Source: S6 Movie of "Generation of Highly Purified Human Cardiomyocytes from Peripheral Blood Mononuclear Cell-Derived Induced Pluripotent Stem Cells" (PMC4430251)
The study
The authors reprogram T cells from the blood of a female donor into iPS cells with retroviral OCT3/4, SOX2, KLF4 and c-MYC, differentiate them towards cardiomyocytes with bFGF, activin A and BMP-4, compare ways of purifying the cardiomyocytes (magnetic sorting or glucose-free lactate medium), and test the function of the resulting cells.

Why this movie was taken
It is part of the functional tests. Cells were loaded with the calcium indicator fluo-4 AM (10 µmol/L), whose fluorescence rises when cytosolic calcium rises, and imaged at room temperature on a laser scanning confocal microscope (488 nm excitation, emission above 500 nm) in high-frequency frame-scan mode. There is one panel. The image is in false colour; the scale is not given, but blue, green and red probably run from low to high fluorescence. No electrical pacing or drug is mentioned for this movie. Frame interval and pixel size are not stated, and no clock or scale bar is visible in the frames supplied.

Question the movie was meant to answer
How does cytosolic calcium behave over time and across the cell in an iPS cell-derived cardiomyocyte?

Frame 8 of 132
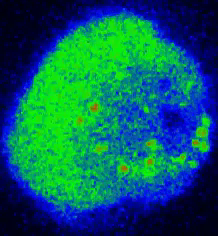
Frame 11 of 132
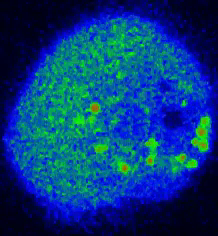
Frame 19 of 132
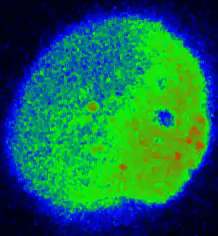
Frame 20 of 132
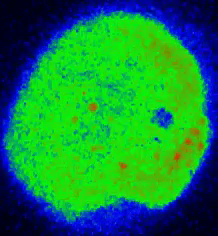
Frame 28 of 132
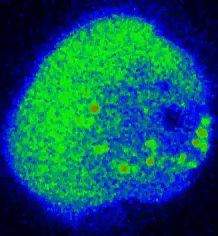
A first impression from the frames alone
A recurrent functional border roughly joins the two contraction notches. Seen: during decline the edge between low and high calcium returns to nearly the same place in several beats (frames 8, 27-28, 48, 67-68, 87, 107). It barely moves over frames 102-105, although diffusion should blur and shift it. The high-calcium crescent starts near the lower notch and curves toward the upper notch. At onset the partly filled cell is divided along a similar line (frames 19, 40, 117). Known: regional differences in release or uptake can leave gradients, and coupled cells can fire with short delays. Inference: the two sides may be separate units, such as two tightly apposed, coupled cells, a cell left joined after incomplete division, or two myofibril and sarcoplasmic reticulum domains. This would explain both the short onset lag and the longer decline lag. It reopens the several-cell idea, which was made less likely only because the outline is smooth at rest. The upper shoulder fits poorly, since it fires with one side and clears late with the other.

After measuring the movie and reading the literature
Heart cell splits into two calcium territories
In the one heart cell filmed, the same soft line separates, in all six complete beats, a side where calcium jumps up and clears early from a side where it rises more slowly and clears late; what causes the line was not tested.

What cannot be settled comes first. The cause of the border is untested: staining of membrane, nuclei, release channels and pumps, or bleaching across the line, needs new cells. There is one cell and no other calcium movie. One of my own supporting claims failed its check: I had found no diastolic release on the far side, but late-side events appear at lower thresholds, and puffs that I injected there were found in only 0, 0 and 15 of 40 trials. What remains is that all 11 large events, in 5 of 6 beats, lie on the vacuole side.

What is seen is a repeatable split. I inverted the false colour to an index and timed every pixel. In 6 of 6 complete beats the vacuole side is at its maximum in the first fully lit frame and falls at once; the far side is at 0.31-0.69, reaches its peak about four frames later, and half-falls about three frames later. The incomplete first beat clears in the same order. Half-fall maps correlate at 0.88-0.95 between beats, and the border returns to within about 2.5 px. At onset it stays put while the far side ranges from 0.29 to 0.67. Onset and decline territories overlap with Dice 0.90.

The first reader's picture needs narrowing. The border is soft: about 4 um at onset and 11-16 um in decline, wider than simulated steps, which lacked motion and diffusion. Its lower third is graded at onset. It misses the notches by 4-6 um. The upper shoulder belongs to both sides. Before the border is reached, a front does move inside the early territory, 27-34% lit in three beats. Timing is at least two-class, but three classes fit as well or better in 4 of 6 beats.

I favour one cell with regionally different release and removal (about 50%), because fast rise and early clearance go together and no diastolic seam is seen. Two apposed cells (about 25%) remain possible, since a slanted membrane would look soft.

The source paper shows this cell only at rest and peak (Fig 5A) and does not mention the border. The nearest paper I opened, PMC3567046, reports edge-to-centre delay and repeat spark sites in such cells. Left as new is a side-by-side, stable border with matching late clearance, in one cell. I call it a new case of a known kind.

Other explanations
1. Two apposed coupled cells, or incomplete division, about 25%. For: two waveforms, onset and decline borders that coincide, narrow middle stretch at onset (12-14 px), contraction notches roughly near its ends, gap-junction dye exchange in the paper's clusters (Fig 6). Against: wider than simulated steps, graded below, no diastolic seam, notches missed by 4-6 um. My simulations lacked motion and a slanted membrane, so this is not excluded.

2. Travelling calcium wave, about 12%. For: first lit patches and large diastolic events lie lower right, and a front moves within the early territory (27-34% lit). Against: the border stays put while the late side climbs from 0.29 to 0.67, and the late side is fairly flat in upper rows. I did not run a simulated wave through this measurement.

3. Imaging or display, about 5% as whole cause. For: line scanning would explain the rise of late-side level down the frame (frame 117: 0.19 to 0.53); colour compression can flatten plateaus. Against: a 3-frame decline lag and a mainly left-right split; the split shows at 80, 50 and 25% levels.

4. Organelles, thickness, nucleus, dye compartments or contraction, about 8%. For: the centre is dimmer at peak, granules persist. Against: normalised maps keep the split. Not resolved.

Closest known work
Nearest: PMC3567046 (opened, passages). Human iPS cardiomyocytes show sparks recurring at the same sites, and a U-shaped front, periphery first and centre delayed, attributed to missing T-tubules and uneven release channels. Same: delay between regions of one cell, uneven release. Left as new: side-by-side territories (not edge v centre), a border at the same place in six beats, and late clearance on the late-rising side.

PMC9527927 (opened, passages): measured regional SERCA2a variation in ventricular myocytes; simulations give faster or slower local decay. Same: possible mechanism. Differs: heart-failure model, no such border in a living iPS cell.

PMC6107030 (opened, passages): atrial model, spontaneous release arises where RyR2 is dense. Differs: simulation.

PMC3069979 (opened, passages): line-scan calcium handling in iPS cardiomyocytes; RyR2 through the cytosol, intense near the nucleus. No territory map in passages read.

PMC7434870 (opened, keyword search empty) and PMC9676373 (opened, nothing relevant in passages). Nine searches.

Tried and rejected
Spark-free late side: withdrawn after threshold and injection controls failed it. Membrane-sharp step: not supported by simulations, but a slanted membrane is untested. Planar gradient: not supported; two v one Gaussian favours two in 6/6, three ties or wins in 4/6. Front crossing the late half: not supported, without a simulated-wave control. Diffusion from the border filling the late side: not favoured, late profile flat in upper rows. Raster scan as sole cause: not supported. Notch-to-notch line: not precise. Seam: none in diastole; gradual brightness change at peak. One border-distance analysis returned empty sets. No frame interval, so no speeds or seconds.

